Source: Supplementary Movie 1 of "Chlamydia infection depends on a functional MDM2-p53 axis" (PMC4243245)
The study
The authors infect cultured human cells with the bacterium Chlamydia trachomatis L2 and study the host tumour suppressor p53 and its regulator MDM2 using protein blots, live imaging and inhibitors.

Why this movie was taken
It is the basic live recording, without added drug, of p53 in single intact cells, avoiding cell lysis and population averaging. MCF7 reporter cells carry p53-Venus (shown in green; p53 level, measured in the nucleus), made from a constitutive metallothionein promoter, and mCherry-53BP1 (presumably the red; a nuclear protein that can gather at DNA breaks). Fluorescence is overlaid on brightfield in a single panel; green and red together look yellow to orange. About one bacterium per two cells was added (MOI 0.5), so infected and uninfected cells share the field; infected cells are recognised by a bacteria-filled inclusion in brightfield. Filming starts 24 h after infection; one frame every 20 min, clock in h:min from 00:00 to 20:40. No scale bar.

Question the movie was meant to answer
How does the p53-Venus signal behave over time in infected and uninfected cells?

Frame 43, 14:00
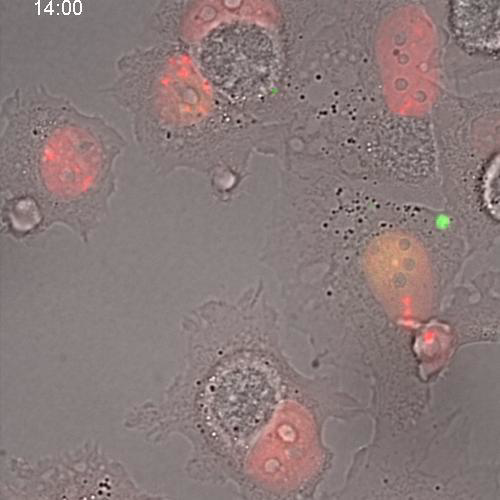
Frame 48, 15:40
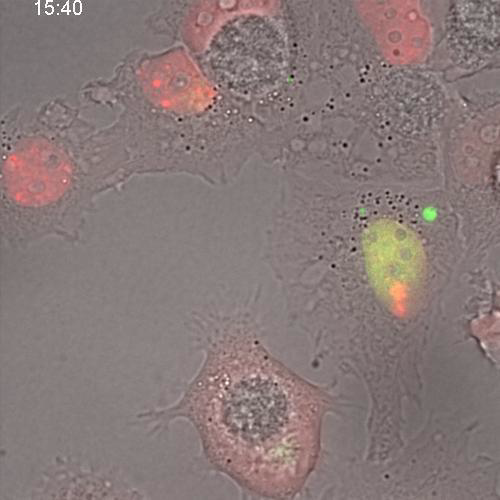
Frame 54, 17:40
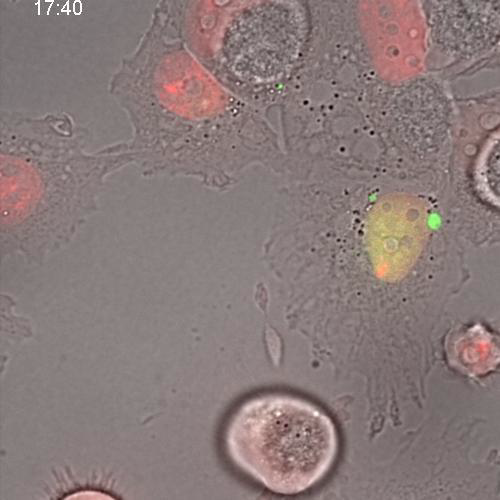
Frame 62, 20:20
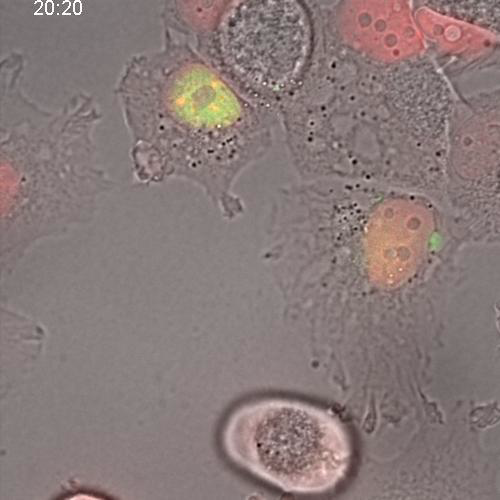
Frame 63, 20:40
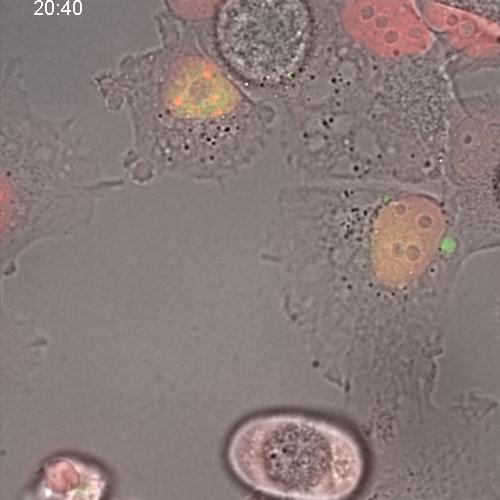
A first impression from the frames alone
An infected cell enters what looks like mitosis with a large inclusion, then stays rounded and unfurrowed for about five hours. Frames show mCherry-53BP1 filling the contracting cell at 15:40, full rounding with retraction fibres by 16:20, and no furrow or re-spreading by 20:40. The inclusion sits in the middle throughout. The uninfected left cell rounded, divided and began re-spreading within about an hour. Other work links Chlamydia to spindle and cytokinesis defects. Inference: a mature inclusion may physically block chromosome alignment or the furrow and hold the checkpoint active. The same cell had stayed almost without p53, so low p53 may have let it enter mitosis despite the burden. This is one cell, and slow death is not excluded.

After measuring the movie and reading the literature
Infected cell enters mitosis, undivided five hours later
One human cell carrying a large Chlamydia inclusion broke down its nucleus, rounded up as in mitosis and was still undivided five hours later when filming stopped, whereas the one uninfected cell that divided in the same field took about 60-80 minutes; one cell cannot show that the infection caused the delay.

What cannot be settled comes first: there is no chromosome marker, death dye or checkpoint test, and only one drug-free infected cell was seen to enter mitosis. Cause and mechanism are therefore untested.

The observation itself is real. In the lowermost infected cell, nuclear mCherry-53BP1 becomes clumped at 15:20 and 20 minutes later fills the cytoplasm but not the inclusion. The red area doubles while total red is conserved, which fits nuclear envelope breakdown. The cell rounds, leaves retraction fibres, and shows no furrow or reformed nucleus by 20:40, at least 5 h later. The one uninfected cell dividing in the same field went through the same sequence and reformed nuclei in about 60-80 min.

A local green patch appears beside the inclusion after breakdown and persists until about 20:00. It looks like p53-Venus on chromosomes, but the control and the infected Movie 5 cell show no such jump, so this identity is unproven. Red falls slowly by a quarter after rounding, partly through edge truncation, and the green fades at the end; slow death in the last hours is not excluded.

Two further infected cells entered a mitosis-like state, both under drugs. One stayed condensed about 3 h and cleaved irregularly; one blebbed or lysed within 2 h. Of four uninfected-looking mitoses, three were normal, but one under long chloramphenicol stayed round about 15.7 h and then blebbed. Abnormal outcomes are thus 3 of 3 infected against 1 of 4, but states of at least 5 h are 1 of 3 against 1 of 4. These counts do not show that infection prolongs mitosis. Physical obstruction and checkpoint arrest remain guesses, and the low-p53 idea is unsupported, since an uninfected cell with visible p53-Venus also entered and divided.

The source paper plots this cell as infected cell 4, labels it 'Mitosis' and marks 'time of cell division' near 40.4 h. Entry is therefore reported. The passages read contain nothing on its length, and the movie shows that no division followed, so the legend's wording is inaccurate for this cell.

Abnormal division in infected cells is well known: blocked cytokinesis, multipolar spindles and centrosome amplification. The nearest paper opened reports that L2 shortens mitosis, opposite to this cell. That makes it a modest lead, and also a reason for doubt. Timing many drug-free infected and uninfected MCF7 mitoses with a chromosome marker and a death dye would decide.

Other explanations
1. Prolonged mitosis unrelated to infection (light damage, unstable MCF7 line): about 40%; the inclusion-free Movie 4 cell stayed round about 15.7 h, though late and in chloramphenicol; 3 of 4 uninfected-looking mitoses were normal. 2. Slow death after mitotic entry (can coexist with either cause): about 25% that the last hours are a dying cell. For: 25% slow red loss and fading green at frames 62-63; the Movie 3 infected cell died within 2 h. Against: no abrupt red loss, blebbing or ballooning. 3. Non-mitotic collapse with nuclear leakage: about 7%; preceding clumping and retraction fibres argue against, and an infected cell lysing in Movie 2 looks different (balloon, loss of red, granular green). 4. Low p53 permitted entry: unsupported; one uninfected Movie 3 cell with clear Venus signal entered and divided, and the main-movie control entered with low p53. 5. Division hidden by the field edge: under 5%.

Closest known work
Nearest opened: PMC4067387 (Brown 2014, passages). Same: abnormal host mitosis after C. trachomatis L2, with multipolar spindles, centrosome amplification, multinucleation. Differs: it says L2 'causes a dramatically shortened mitosis by causing premature anaphase onset' and finds a lower mitotic index; this one MCF7 cell is prolonged. That finding also counts against infection being the cause of a long mitosis here. PMC3538680 (opened, passages): early anaphase onset in HeLa, but also describes earlier work as 'delaying the SAC'; cites failure at abscission. PMC2657910 (opened, passages): infection or CT223 blocks or slows cytokinesis; cites Greene and Zhong 2003, Horoschak and Moulder 1978 and Campbell 1989 (inclusions during mitosis), not opened (PMC414078 unavailable). PMC10193975 (abstract only): CteG and centrosome amplification. PMC9066052 (abstract only): endomembranes around misaligned chromosomes delay mitosis, no infection. Left as new: only a single-cell, drug-free example of at least 5 h without division.

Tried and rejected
Leakage as the cause of red filling the cell: rejected at frames 47-49, integrated red conserved. Other round cells of the main movie as replicates: not counted. The right-edge one carries an inclusion and is intermittently round, nucleus mostly out of field; the bottom-left one rounds at frame 53 and is shrunken and bright at 63, infection status not visible. Green patch as a general chromosome marker: failed, no jump in the main control or the infected Movie 5 cell, and the Movie 3 box is confounded by a bright neighbour. Solidity test for a furrow: unreliable, mask catches debris and the field edge; absence of a furrow rests on inspection.

